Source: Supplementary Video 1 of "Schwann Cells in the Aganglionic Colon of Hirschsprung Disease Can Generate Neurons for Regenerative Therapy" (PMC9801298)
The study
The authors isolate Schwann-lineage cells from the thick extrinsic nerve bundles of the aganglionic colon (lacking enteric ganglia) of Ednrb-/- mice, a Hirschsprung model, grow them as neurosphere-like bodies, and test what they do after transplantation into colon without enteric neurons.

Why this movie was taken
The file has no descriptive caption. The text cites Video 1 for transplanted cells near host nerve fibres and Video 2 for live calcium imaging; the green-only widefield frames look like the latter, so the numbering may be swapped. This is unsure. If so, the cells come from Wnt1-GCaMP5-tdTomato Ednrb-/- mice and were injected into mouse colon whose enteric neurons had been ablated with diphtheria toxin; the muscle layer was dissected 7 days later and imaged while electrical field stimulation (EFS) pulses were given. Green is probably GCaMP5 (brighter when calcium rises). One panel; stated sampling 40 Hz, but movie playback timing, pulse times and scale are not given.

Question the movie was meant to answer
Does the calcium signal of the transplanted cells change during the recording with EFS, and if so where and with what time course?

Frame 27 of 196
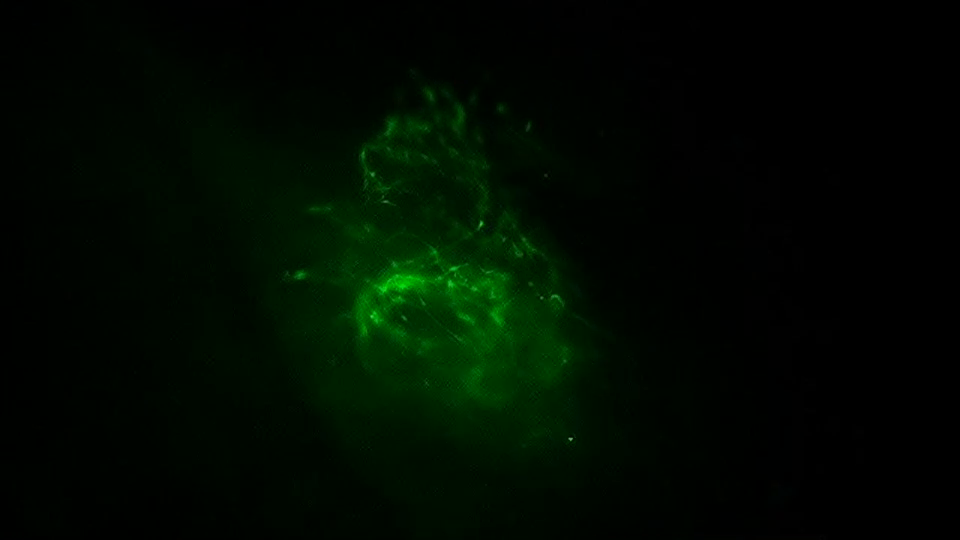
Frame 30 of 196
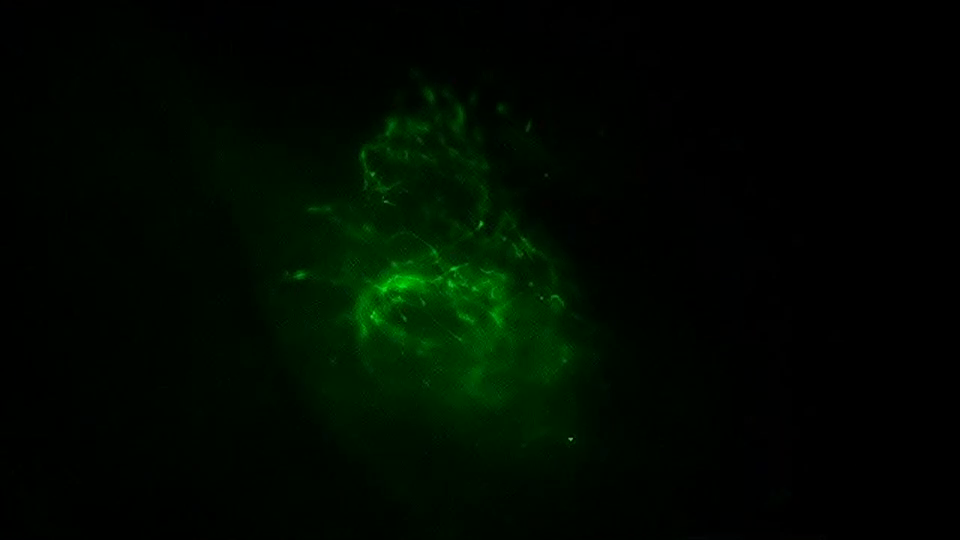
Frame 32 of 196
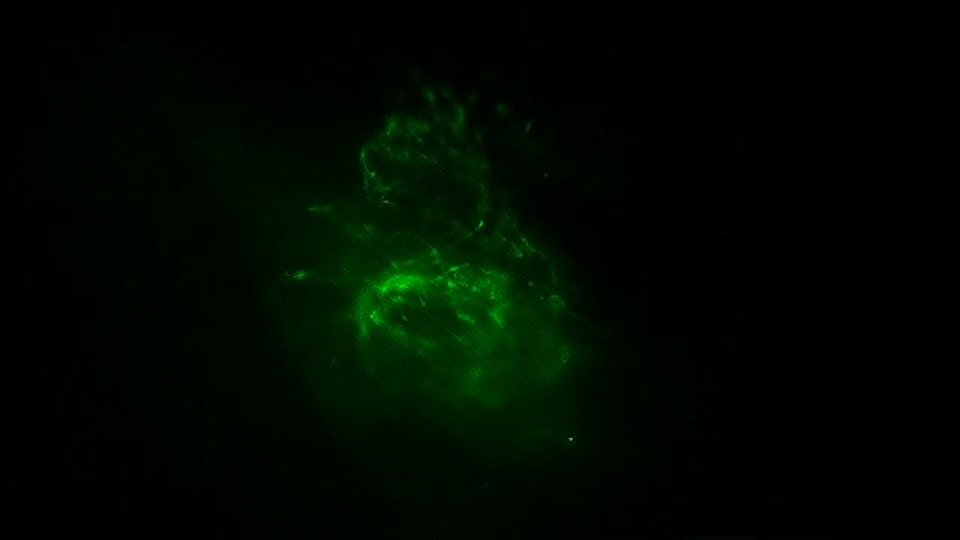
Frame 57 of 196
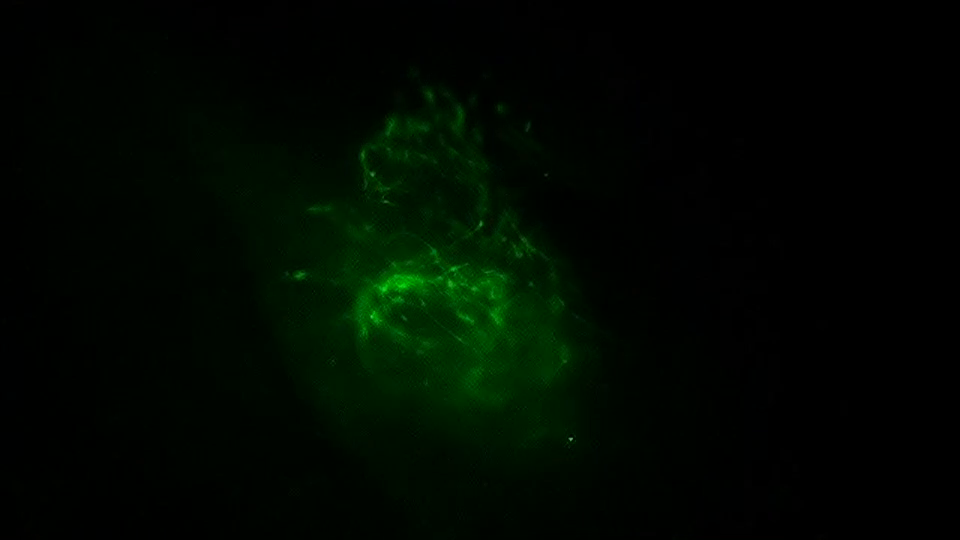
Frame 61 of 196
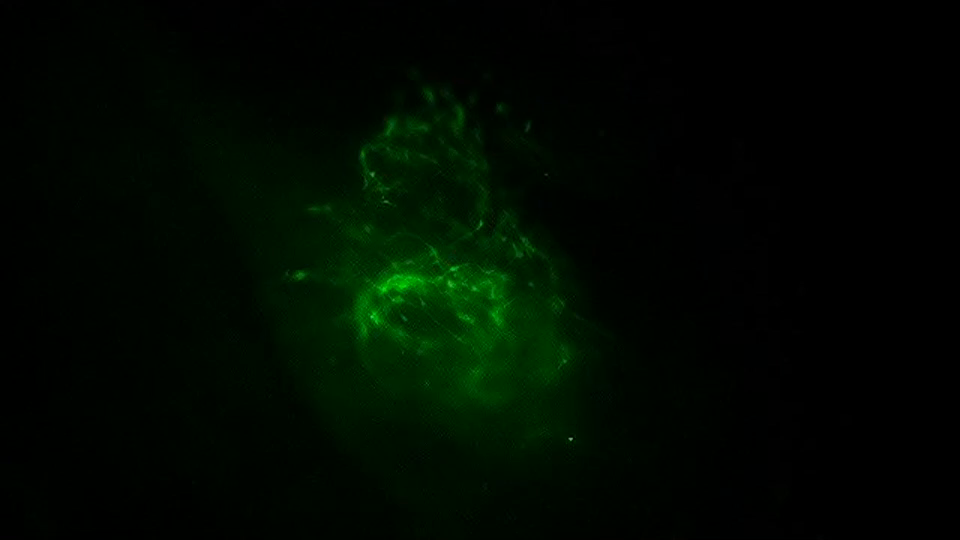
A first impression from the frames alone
The graft fires as separate single-cell events with no graft-wide response and no confirmed repeat. Seen: about ten local GCaMP5 rises at different sites and times, with neighbours staying at rest. Most recover in place; the last is still rising when the movie ends. Known: a field pulse reaching excitable neurons should raise calcium in many of them almost together. Inference: either few cells are excitable and respond at variable delay (synaptic or glial), or much of this activity is spontaneous. If spontaneous, it occurs in Ednrb-null cells, so endothelin signalling through EDNRB would not be required. Pulse times are unknown, so evoked and spontaneous cannot be separated.

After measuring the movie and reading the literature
Transplanted nerve cells light up singly, not together
In one recording of a graft of Schwann-derived cells from Hirschsprung-model mice, about 13 local calcium rises occur one after another with no visible whole-graft flash; the paper plots examples that follow electric pulses, but the remaining rises are not shown to be tied to the pulses.

What cannot be tested comes first. There is no sham, drug or Ednrb-positive recording, and the only other movie is a rotating confocal stack, so cause, cell type and repetition remain open. Everything below rests on one movie.

The graft shows 13 local calcium rises scattered over its area, 8 of them strong; neighbours stay flat. The same detector also finds 7 dips for 16 rises, so the weak events are uncertain. A field-wide brightness drift affects dark areas as much as the graft and is not a response. I found no graft-wide rise at the plotted pulses. One interval shows a fall slightly outside the null range, and a common rise below roughly 0.1-0.2 could be missed.

Two parts of the first account change. One round body brightens twice, on opposite rims, at frames 28 and 137, so a repeat exists unless these are two cells. And pulse times can be estimated: Figure 5H is this field turned by 180 degrees, and its traces for Cells 4 and 1 match sites A and C better than any shifted version. Cell 3 at site D is only tentative.

With those times, 7 of 13 onsets follow a pulse within 12 frames against 2.6 expected, in three alignments. A fourth gives 3 of 13, with 5 onsets before a pulse. The authors picked their cells for following pulses, and once A, C and D are left out only 4 of 10 follow a pulse, which chance could give (p about 0.12). Onsets alone do not cluster. I therefore hold the mixed reading, a few cells answering pulses plus events not tied to them, at only about even odds. Mostly spontaneous firing is the main rival.

The paper already reports variable EFS responses and plots four cells, so the core is published. Figure 6 shows a TTX-sensitive restoration of contraction, which supports working neurons in treated colon but does not test these calcium events. Spontaneous transients in enteric grafts have been mentioned, and unsynchronised events are known in embryonic crest, where EDNRB blockade removes most of them. What is left as new is up to six rises away from pulses in Ednrb-null grafted cells, five of them weak. That is a lead, not a finding.

Speed cannot separate neurons from glia, because the figure's time bar and the Methods disagree. The arrows in 5H also seem not to mark the matching sites; the raw stack and the stimulus log would settle both.

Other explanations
1. All or nearly all events spontaneous, the pulse match reflecting selection (about 33%). For: 6 of 13 events (K, N, L, M twice, B) start more than 12 frames after the preceding pulse in the cell 3/4 alignment; remaining 10 not significantly locked. Against: A and C start close after plotted pulses, and the authors describe an immediate upstroke.
2. All evoked, with variable synaptic or glial delay (about 12%). For: in native colon glia follow neurons by 2-3 s, in patchy order. Against: B starts about 60 frames after the last pulse. Untested: delay in seconds, because the 5 min bar implies a recording of about 40 min, Methods say 10 min for the in vitro protocol, and a 5 s bar would mean about 40 s (inference).
3. Artefact (about 5% for the 8 strong events; higher for the weak ones). Against: smooth multi-frame rises at fixed sites. It explains the global swings and frame 164.
4. Synchronous response below about dF/F 0.1-0.2: not excluded; compatible with all the above.

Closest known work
Nearest: PMC9801298 (opened, source): same recording, same variable single-cell EFS responses. Left over: the whole-field view and the off-pulse events, in 1 movie.
PMC5215633 (passages opened): human GCaMP graft; evoked transients plus 'occasionally' spontaneous transients in grafted cells (data not shown). Differs in donor cell.
PMC4732685 (passages opened): mouse enteric crest grafts, Fluo-4; widespread TTX-sensitive transients on stimulating host fibres. Differs: widespread, other donor, TTX control.
PMC12876838 (passages opened): embryonic enteric crest has spontaneous, unsynchronised single-cell events; EDNRB blocker BQ788 cuts activity 77%, not 100%; EDN3 mutant about 25% lower. Differs: embryonic, not grafted Schwann cells.
PMC11363105 (passages opened): nicardipine nearly abolishes spontaneous enteric activity in fetal and adult gut.
PMC4639702 (passages opened): staggered neurons, delayed glia in native colon.
PMC11697211 (passages opened): EFS transients in cultured enteric neurons.

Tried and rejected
Global brightness swings as a graft response: rejected. Graft-wide rise after pulses: none; limit about dF/F 0.1-0.2. Frame 164 events: motion. Pulse locking outside the authors' plotted cells: not significant, 4 of 10, p about 0.12. Clustering without pulse times: none. Cell 3 = D on correlation alone: beaten by a wrong shift. Cell 2: no firm site. Flipping arrows to fit: no single flip fits.

